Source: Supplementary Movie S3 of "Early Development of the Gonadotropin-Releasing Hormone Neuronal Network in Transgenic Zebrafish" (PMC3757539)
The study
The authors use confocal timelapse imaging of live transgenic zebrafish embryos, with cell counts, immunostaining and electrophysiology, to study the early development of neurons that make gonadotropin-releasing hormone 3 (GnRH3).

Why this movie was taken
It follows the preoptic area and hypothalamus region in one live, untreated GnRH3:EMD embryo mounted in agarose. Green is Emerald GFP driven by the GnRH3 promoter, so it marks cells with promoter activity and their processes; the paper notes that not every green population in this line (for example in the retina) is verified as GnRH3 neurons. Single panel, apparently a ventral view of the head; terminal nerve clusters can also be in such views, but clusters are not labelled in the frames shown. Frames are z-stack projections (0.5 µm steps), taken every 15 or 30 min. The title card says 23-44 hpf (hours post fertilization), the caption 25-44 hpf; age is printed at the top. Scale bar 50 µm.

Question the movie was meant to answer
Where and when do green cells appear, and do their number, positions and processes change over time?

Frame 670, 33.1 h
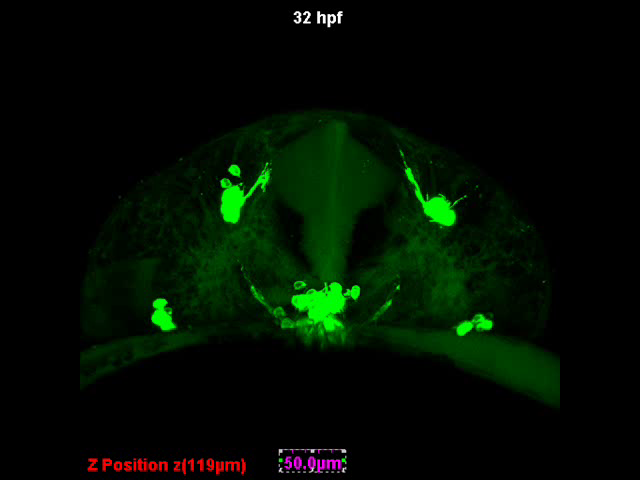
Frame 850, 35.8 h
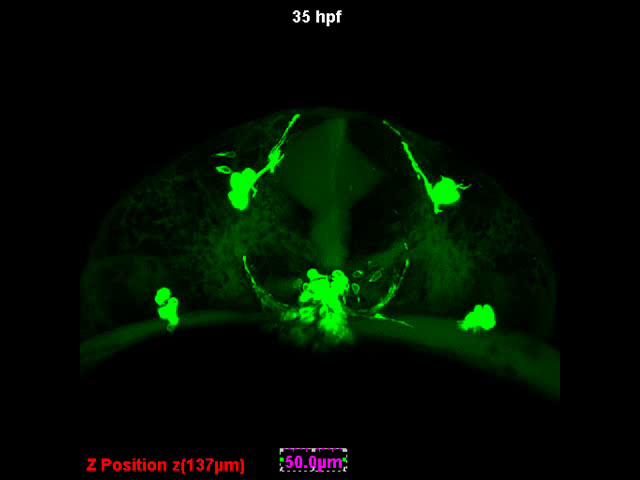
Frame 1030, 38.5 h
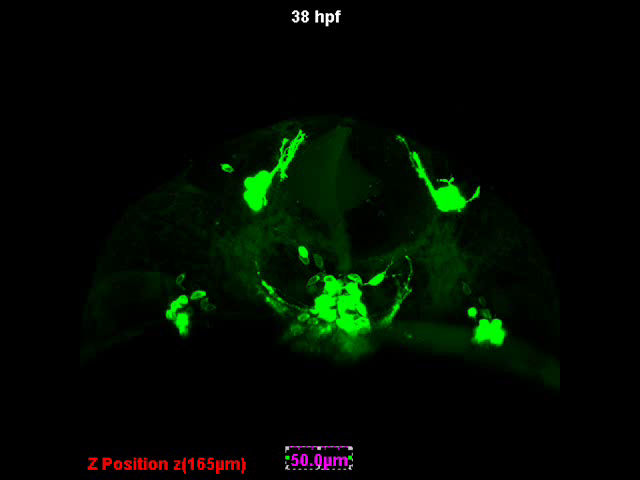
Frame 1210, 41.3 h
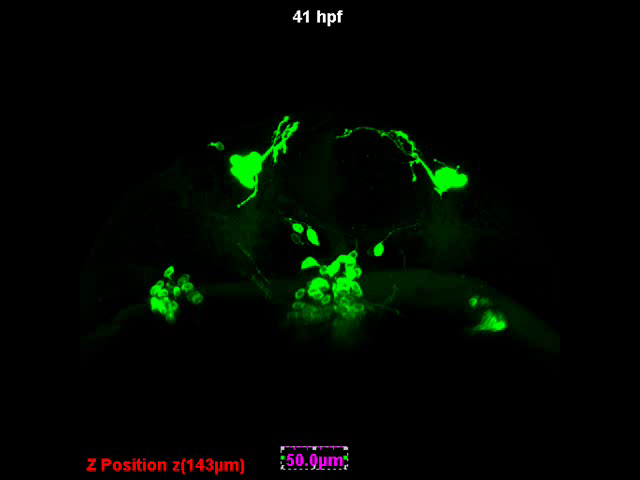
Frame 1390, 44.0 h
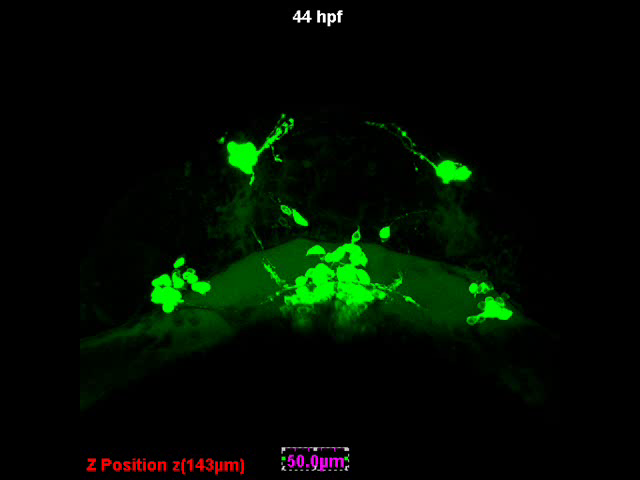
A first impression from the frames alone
A labelled cell appears to leave the front of one putative terminal nerve group and move outward, then dims. Seen: two small cells sit directly in front of the soma cluster at 32.5-33 hpf. By 34.5-35 hpf they shift outward relative to the cluster and the front one looks elongated, with a thin outward extension. From about 36 hpf only one is clear, now lateral to the cluster. It stays there to about 42 hpf, then becomes very faint or absent, even though the whole image is brighter at 44 hpf. By eye the lateral shift relative to the neighbouring somata is about 15-20 µm, mostly over 2-3 h. The partner group shows no similar offset. Inference: this is the best candidate for labelled-cell displacement in the movie and qualifies the earlier statement that no labelled cell is seen travelling (it does not travel between groups). Options: short-range migration, a placodal cell being drawn outward as the olfactory epithelium shapes, or an olfactory sensory-type cell with transient promoter activity. A tilt acting on cells at a different depth is the main alternative, and identity between frames is not certain.

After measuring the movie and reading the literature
Two isolated nasal cells shift outward, then dim
In one zebrafish embryo, two glowing cells that light up just in front of the left terminal nerve cluster (not seen leaving it) both end up about 25-30 micrometres further out relative to that cluster, become stretched, and then dim at different times; embryo tilt could explain part of the shift.

Untested first: there are no depth data and no cell-type markers, so embryo tilt cannot be excluded and identity and mechanism are inferred.

The first reader saw a labelled cell leave the front of the left terminal nerve (TN) group, move outward and dim. The pixels show two cells, and neither is seen leaving the group. Cell A lights up as an isolated ring at 26 hpf and by 28.5-30 hpf has a thin process toward the TN fascicle. Cell B lights up at about 29-29.5 hpf between A and the cluster.

Both (2 of 2 cells, one side of one embryo) end some 25-30 um further out relative to the cluster between 30-31 and 37-37.5 hpf. They also stretch mediolaterally, but stretching is not the whole effect: the inner end of each cell also moves outward from the head midline. Against the retinal midline, the cells move out about 19-22 um and the left cluster moves in about 6 um.

A fades nearly to background by 37 hpf while B beside it stays bright, so A's loss is not bleaching. B dims slowly to 42 hpf. At 43-44 hpf a compact bright spot remains by the cluster and may or may not be B, so 'absent' is not supported.

Measurements against a pure shift: B's offset follows the narrowing between TN clusters (rho -0.74), about two thirds of B's midline-relative movement falls within that narrowing, the gap partly reverses late, and the yolk becomes asymmetric. A and B do not move rigidly before 34.5 hpf. In favour of a real component: A had shifted 15.7 um relative to the cluster before most narrowing, the TN midpoint is steady against the retinal midpoint, and both clusters move inward similarly.

Movie S2, apparently another embryo, contains one flask-shaped outer cell with an outward tip that shifts about 9 um and dims by 31 hpf. It repeats the cell's look and fading, not the size of the shift. S4, at 45 hpf, shows no isolated outer cell at 2 of 2 clusters but is not a timelapse.

The best reading, about even odds, is olfactory-epithelium cells with transient reporter activity, displaced as the pit forms (just formed by 36 hpf). The source paper does not mention this in the parts read; Fig 4A shows A and B unmarked at 30 hpf and crops the later position. Lateral movement of placode neurons is known at earlier ages (PMC5561127). What remains is a modest possible new case in GnRH3-reporter cells.

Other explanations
1. Tilt/roll acting on cells at another depth: about 25% as main cause, probably a contributor. For: B offset vs TN separation Spearman rho -0.74 (autocorrelated, so p not meaningful); most of B's midline-relative outward movement (about 12.6 of 19 um) falls at 34.5-37.5 hpf, when TN separation shrinks; offset partly reverses at 43-44 hpf when separation recovers; yolk becomes asymmetric; hypothalamus drifts against the retinal midline after 37 hpf. Against: A shifted 15.7 um relative to the cluster by 34.5 hpf with only 4.6 um change in TN separation; TN midpoint stays 14.1-18.1 um from retinal midpoint at 30-42.5 hpf; both clusters move inward similarly at 34-38 hpf, unlike simple roll.

2. Active migration by the cells, about 10%. For: A moved more than B early, and A has an outward extension. Against: both move in the same direction over the same period; no detachment from the cluster.

3. Early-born neurons dying, about 10%, not exclusive with the best reading. For: A thins and vanishes, B ends as a compact spot. Against: no fragmentation of A; reporter loss or leaving the imaged depth fit equally.

4. Late identity swap: low for B at 30-42 hpf (followed at every timepoint); open at 43-44 hpf.

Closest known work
Nearest, PMC5561127 (opened in passages): zebrafish olfactory placode neurons move laterally, mainly passively, with axon tips held at the brain. Same: outward soma displacement, medial process. Differs: placode assembly at about 15-21 hpf, ngn1:gfp cells. Left as new: possible outward shift of two GnRH3-reporter cells at 31-37.5 hpf, with fading.

PMC5749950 (opened in passages): gnrh3:eGFP cells backtracked, 12-36 hpf, to preplacodal ectoderm; complete overlap with Islet1/2 at 48 hpf. No outward shift or fading found in passages read.

PMC13342788 (opened in passages): distinct GnRH3 cells in olfactory epithelium versus TN/bulb at 7 dpf; cautions that promoter reporters can capture transient activity. No early live tracking.

PMC7952648 (opened in passages): pits just formed at 36 hpf; timing only. PMC11666240 (opened in passages): placode axon and soma behaviour, no gnrh3 tracking in passages read. PMC4039432, PMC4122407 (opened in passages): gnrh3 reporter pattern or cell counts. PMC5514040 (search result only): radial movement of adult sensory neurons. Whitlock & Westerfield 1998 not opened; known only as cited in a check.

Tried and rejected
Median-background segmentation broke up the saturated cluster, replaced by raw threshold plus opening. Cell centres were picked by hand from a check components, with a few read by eye or interpolated; A's centres after 35 hpf are weakest. Elongation alone rejected: inner ends also moved. Hypothalamus rejected as the main midline because new cells and yolk glow move it after 37 hpf; retinal midpoint used, though retinal groups also gain cells. Global bleaching rejected for A only, because B stays bright. Complete absence at 44 hpf rejected (compact spot). Near-rigid motion of the pair, stated in my first draft, withdrawn for 31-34.5 hpf. Tilt could not be rejected.

